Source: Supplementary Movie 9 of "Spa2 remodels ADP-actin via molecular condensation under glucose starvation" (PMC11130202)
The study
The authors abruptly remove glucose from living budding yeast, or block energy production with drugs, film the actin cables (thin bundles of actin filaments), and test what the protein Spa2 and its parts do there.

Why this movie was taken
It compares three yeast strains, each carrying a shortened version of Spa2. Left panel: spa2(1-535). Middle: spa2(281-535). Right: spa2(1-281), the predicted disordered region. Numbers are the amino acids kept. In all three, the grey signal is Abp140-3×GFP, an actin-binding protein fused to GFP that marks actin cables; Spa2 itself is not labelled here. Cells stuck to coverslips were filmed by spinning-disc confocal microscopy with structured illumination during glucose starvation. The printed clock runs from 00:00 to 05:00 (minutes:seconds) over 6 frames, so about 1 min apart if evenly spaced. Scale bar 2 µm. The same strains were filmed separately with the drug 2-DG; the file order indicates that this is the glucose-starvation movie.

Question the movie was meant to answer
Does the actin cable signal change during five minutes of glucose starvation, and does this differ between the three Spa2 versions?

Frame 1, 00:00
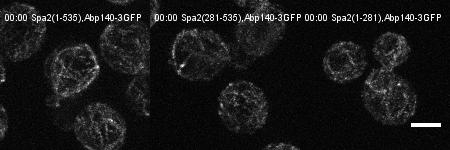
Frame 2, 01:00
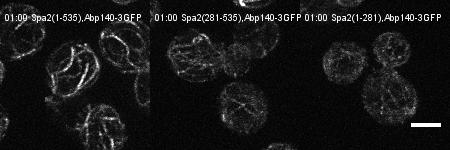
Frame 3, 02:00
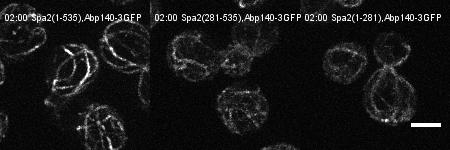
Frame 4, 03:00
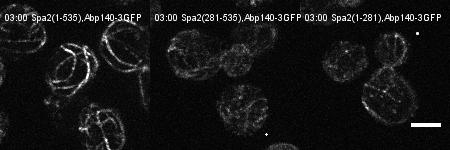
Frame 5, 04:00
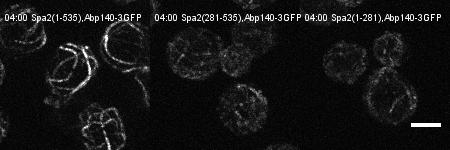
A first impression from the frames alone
A synchronous transient of cables peaks near two minutes and then collapses. Frames: at 02:00 all three spa2(1-281) cells, including one not attached to the others, show longer strands than at 01:00, and most fade by 03:00. The 281-535 cells also look most cabled at 02:00. Inference: starvation may trigger a common assembly or bundling phase independent of full Spa2(1-535), followed by a retention step that fails. Timing shared by unattached cells argues for a metabolic trigger, but a field-wide focus excursion would also be synchronous.

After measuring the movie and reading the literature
Possible brief actin cable burst without working Spa2
In a few energy-starved yeast cells carrying non-working pieces of Spa2, actin cables look clearer for a minute or two, around two to four minutes into the stress, than before or after; whether starvation causes this has not been tested.

What could not be tested comes first: there are no z-stacks, no fed or mock-exchange control and no ATP readout in these cells, so a starvation trigger is untested.

When energy is cut, wild-type yeast gathers its actin into thick cables, which the paper attributes to Spa2 and its 1-535 part. The reader noticed that cells with non-working pieces of Spa2 nevertheless look more cabled at two minutes.

The rise is in the pixels. Line contrast goes up from 1 to 2 min in 3 of 3 spa2(1-281) cells, by 44-72%, and 3 of 3 spa2(281-535) cells have a weak maximum at 2 min. The same filter finds the large, lasting response in spa2(1-535). The collapse at 3 min holds for only 1 of 3 spa2(1-281) cells; all three are near their starting contrast at 5 min. In absolute terms the cables at 2 min are only 5-14% brighter than at the start.

Looser timing recurs. Maximum contrast falls at 2-4 min in 16 of 19 fragment or non-responding cells: 6 of 6 here, 6 of 6 in Movie 10 (2-DG), 3 of 3 and 1 of 4 in Movie 3, whose labels conflict with its description. Panel means agree in 6 of 6, two of them barely, and I chose the window after looking. The exact 2-min peak occurs in 1 of 13 cells outside this movie.

Several results cut against a failed retention step. Cells with working Spa2 also peak at 2-4 min in 5 of 7 cases, and their panels also dip at 5 min in Movies 10 and 3. In Movie 10 the 1-281 panel remains above its start. Single hxk2Δ cells fluctuate about as much, though not together.

Bleaching cannot cause the loss. About one pixel of blur could; the 1-281 cells look hollow at 2 min, and one 281-535 cell doubles in brightness from 0 to 2 min. Focus change therefore stays open, as does a response to the medium change.

The paper plots only 0 and 5 min for these strains (Fig. 2); Figure R5 in the review file covers 0-120 s without a truncation strain labelled. The nearest outside paper I opened, PMC5349148, shows persisting cables without glucose but no spa2 mutant. Xu and Bretscher 2014 could not be read.

My reading: a weak, passing rise in cable contrast is seen. A Spa2-independent coarsening step is the best single explanation at about 35%, with ordinary turnover close behind. Stacks every 10 s in spa2Δ, with and without glucose in the exchanged medium, would decide.

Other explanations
Ordinary cable turnover in few cells, about 30%. For: single-cell residuals in Movie 9 (SD 0.09-0.22 log units) overlap hxk2 in Movie 1 (0.10-0.16); peak times differ between movies. Against: 6 of 6 panels share the direction, and hxk2 cells are not synchronous (pairwise r 0.09, -0.41, -0.26).
Focus or projection change within each recording, about 18%. For: hollow rimmed cells at 2 min, middle 281-535 cell doubling in brightness, blur of about 1 px sufficient; legends say maximum projection, the rebuttal says average. Against: 7.5 µm stacks by Methods; different strains, so evidently separate recordings (inference); spa2(1-535) cells also hollow, lastingly, as cables thicken.
Mechanical or medium-change response with recovery, about 15%. For: a dip from 0 to 1 min in 3 of 3 Movie 3 middle cells and 2 of 3 Movie 9 1-281 cells, after which absolute signal merely returns. Against: no such dip in most fragment cells of Movie 10 or in the 281-535 panel of Movie 9 as a whole. No mock exchange filmed.
Bleaching or saturation, about 2%: bleaching rejected by simulation.

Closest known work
PMC11130202 (source, opened): same strains, marker and treatment. Sustained bundling with Spa2(1-535); no significant change in either fragment at 5 min under glucose starvation. What is left as new is only a possible passing rise between those two points.
PMC5349148 (Vasicova 2016, opened, passages; nearest outside paper opened): live Abp140-GFP cables persist to 80 min without glucose; rho0 cells quickly get foci and residual bundles. No spa2 mutant and no minute-scale rise and fall in the passages read.
Xu and Bretscher 2014 (not found in PMC, not opened; known from citations): rapid glucose depletion stabilises cables. Could contain early kinetics that I could not check.
PMC6838200 and PMC8635511 (search openings only, not opened): Spa2-Aip5 condensates under stress; actin-cofilin rods under metabolic stress. Different structures.

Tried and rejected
First masks were misplaced; redone in checks. A strict 2-min peak: p = 0.04 on L/m across panels, and 1 of 13 cells outside this movie, so rejected as a general timing. The reader's 3-min collapse: 1 of 3 1-281 cells. Absolute line signal gives weaker support (2-4 vs 1 min, p = 0.12). Failed retention as specific to fragments: not established, since functional panels also dip at 5 min in Movies 10 and 3 and Movie 10 1-281 stays above its start. Bleaching rejected by simulation. Cell area was too blunt to test focus. Movie 8: fragments themselves form no filaments. Movie 4 too noisy to score.

